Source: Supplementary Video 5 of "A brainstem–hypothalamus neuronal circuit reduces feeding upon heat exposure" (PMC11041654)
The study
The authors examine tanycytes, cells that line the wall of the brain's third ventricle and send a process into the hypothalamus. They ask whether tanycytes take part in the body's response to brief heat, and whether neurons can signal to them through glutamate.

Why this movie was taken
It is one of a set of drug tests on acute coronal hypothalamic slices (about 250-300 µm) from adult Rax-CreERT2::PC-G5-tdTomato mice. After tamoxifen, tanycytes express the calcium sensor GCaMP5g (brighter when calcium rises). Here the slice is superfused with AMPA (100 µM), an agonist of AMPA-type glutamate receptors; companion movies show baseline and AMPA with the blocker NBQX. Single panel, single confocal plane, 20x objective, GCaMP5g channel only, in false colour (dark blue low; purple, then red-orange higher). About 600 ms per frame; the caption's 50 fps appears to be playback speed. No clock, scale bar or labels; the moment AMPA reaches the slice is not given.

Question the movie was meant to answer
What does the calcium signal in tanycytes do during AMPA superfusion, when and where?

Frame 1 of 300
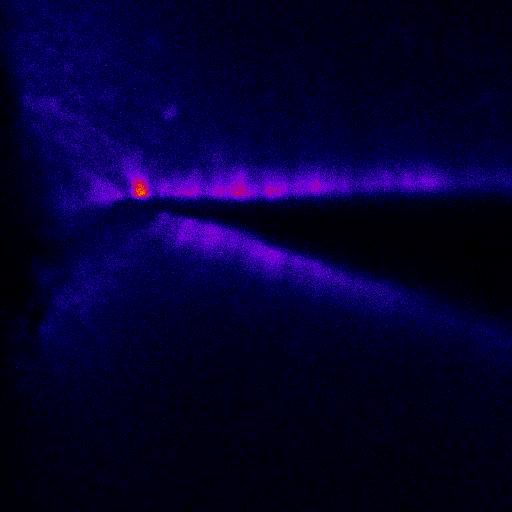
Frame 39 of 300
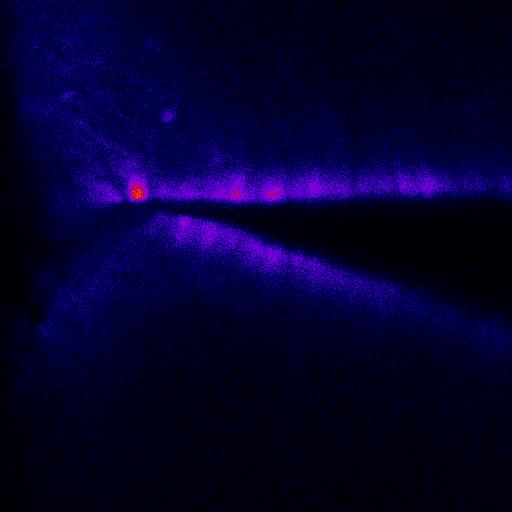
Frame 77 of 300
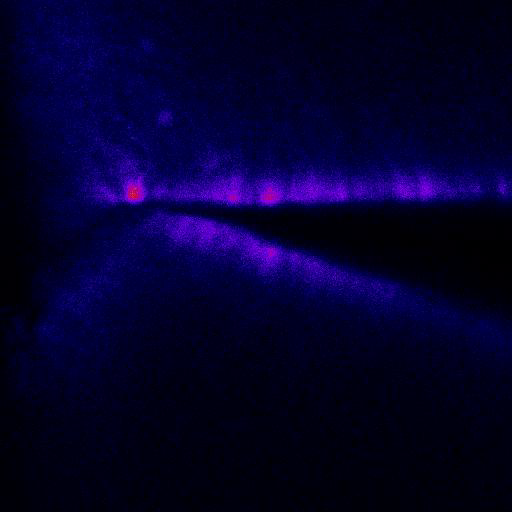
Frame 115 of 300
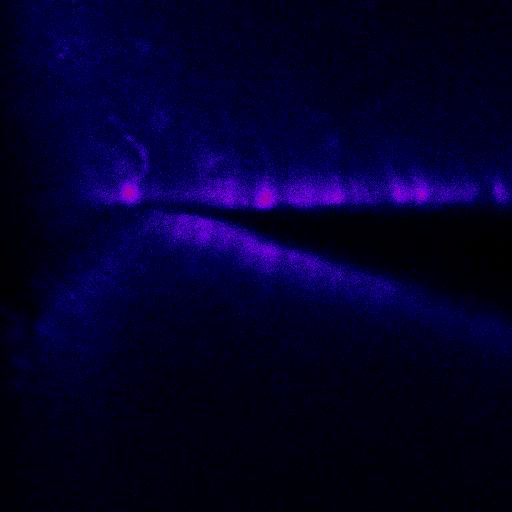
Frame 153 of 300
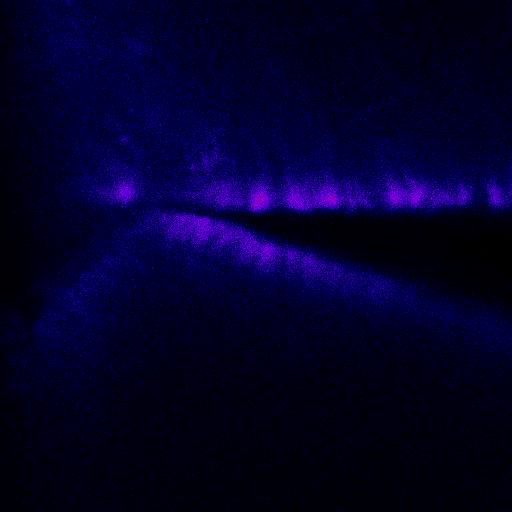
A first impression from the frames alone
AMPA is accompanied by sparse, unsynchronised calcium flashes, not a rise or wave along the tanycyte wall. Seen: single sites flash for one to a few seconds while their neighbours stay flat, and neither wall rises as a whole. By the notes' measure, about 50 events occur here, about six at baseline and none with AMPA plus NBQX. Established: tanycytes are strongly gap-junction coupled, and a bath agonist reaches all cells. A uniform response or a spreading wave would therefore have been plausible. Inference: only a subset of cells may have functional AMPA receptors or active inputs, or the calcium rises may be too small and short to pass to neighbours.

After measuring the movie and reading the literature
AMPA: local calcium flashes, no visible wave
In one brain slice bathed in a glutamate-like drug, 42 brief calcium flashes occurred at scattered spots along and behind the ventricle wall at unrelated times, with no shared flare or obvious wave, and they became rare by the end of the film.

Limits first: there is one AMPA movie, AMPA's arrival is unmarked, and neither sodium channels nor gap junctions were blocked with it. Cause and mechanism are therefore untested.

Tanycytes are coupled, and a bath drug reaches all of them, so a wall-wide flare or wave was plausible. The first reader saw scattered flashes instead, and the pixels agree. After converting colour to intensity and correcting drift, I counted 45 brief brightenings under AMPA, 8 at baseline and 1 with NBQX, against 1, 0 and 0 sign-flipped events; without the first three frames, 42, 8 and 0. They last 1-2 s at about 34 sites. Only 16 of 45 are on the bright wall, so many may lie in processes or other labelled cells.

Their timing is independent: 27 near pairs within 30 frames, 28.9 expected. Signal falls to noise within about 20 px, and the wall mean has no brief rise above 0.9%. But a weak wave (10% at 1 px/frame or slower) would be missed, and known tanycyte waves average only two cells. PTX and KCl films show similarly small events but a weak hint of neighbour clustering.

Two results weaken the drug contrast. Events decline from 25 to 13 to 4 per third, ending at the baseline rate of 4. And the NBQX film is so dim that only 44-57% of inserted AMPA events are recovered. Its silence is still unexpected at the average AMPA rate (18-24 expected) but hardly at the final rate (about 3). The AMPA film also starts about 60% brighter than baseline ended. Lumen and distant tissue brightened too, so bleaching recovery or refocus is likeliest, yet a shared rise before filming remains possible.

Best reading (about 60%): AMPA transiently raises the rate of local events without visible propagation. Whether it acts on tanycytes or through neurons is open. The reader's 'subset with receptors' is unproven; the paper's tanycyte trace shows a large AMPA current.

The paper already plots this. Extended Data Fig. 7b has AMPA peaks near frames 10, 40-50 and 72, matching this film, on falling baselines, with flat controls. What it leaves out is the whole-field count, the decay after frame 100 and the lack of visible spread, which contrasts with its argument for gap-junction amplification. That remainder is modest and rests on one slice. AMPA with marked arrival, TTX and then a gap-junction blocker would decide it, as in olfactory ensheathing glia.

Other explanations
1. Passing activity or slice rundown, not AMPA (about 20%). For: events fall 25, 13, 4 and end at the baseline rate; fixed order; another slice's baseline has 7.4 per 100 frames. Against: 25 against 1 in the first 100 frames, well matched field (correlation 0.93).
2. Shared rise outside the recording (about 15-20%). For: walls start about 60% brighter than baseline ended, at equal gain. Against: far tissue and lumen brightened as much or more, fitting bleaching recovery or refocus. Not excluded.
3. Weak, slow or very short spread (about 25%; compatible with the main reading). For: published tanycyte waves average two cells at 1.2 um/s; event 74-76 runs from process to wall; slow weak injected waves are missed.
4. NBQX silence from dimness and focus (contributes, about 25%). For: 44-57% recovery, field correlation about 0.6. Against: 18-24 events still expected at the mean rate.
5. Motion, codec or noise (<3%). Against: 45 positive, 1 flipped.

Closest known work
Nearest: PMC11041654 (opened, source), Extended Data Fig. 7b: same flashes plotted. Left as new: whole-field counts, lack of visible spread and the decay, in one movie.
PMC7322081 (passages opened): stimulating single tanycytes gives waves averaging 13.8 um, two cells, at 1.2 um/s; spread exists but is short; no AMPA.
PMC5681271 (passages opened): amino-acid puffs give tanycyte calcium waves; different agonist and receptors.
PMC6275304 (passages opened): dye coupling to 45 cells per plane; no AMPA calcium.
PMC6788192 (passages opened): AMPA-receptor calcium transients in olfactory ensheathing glia, with TTX and gap-junction block.

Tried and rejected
Per-pixel z-score detection gave hundreds of codec-noise events of both signs. A first script returned nothing and was rerun (12, 17). Wall-mean 'robust sd' was zero, because a running median follows a monotone trend; its 12-of-12 scores are discarded and the largest real excursion used (32). The 39-of-42 NBQX sensitivity estimate is replaced by insertion (25, 40). Diagonals in the upper-wall kymograph are drift (20). Events in frames 1-3 are start-of-record changes and were dropped from tests. Several literature searches returned nothing closer (21-23, 28-30, 36, 37, 39).

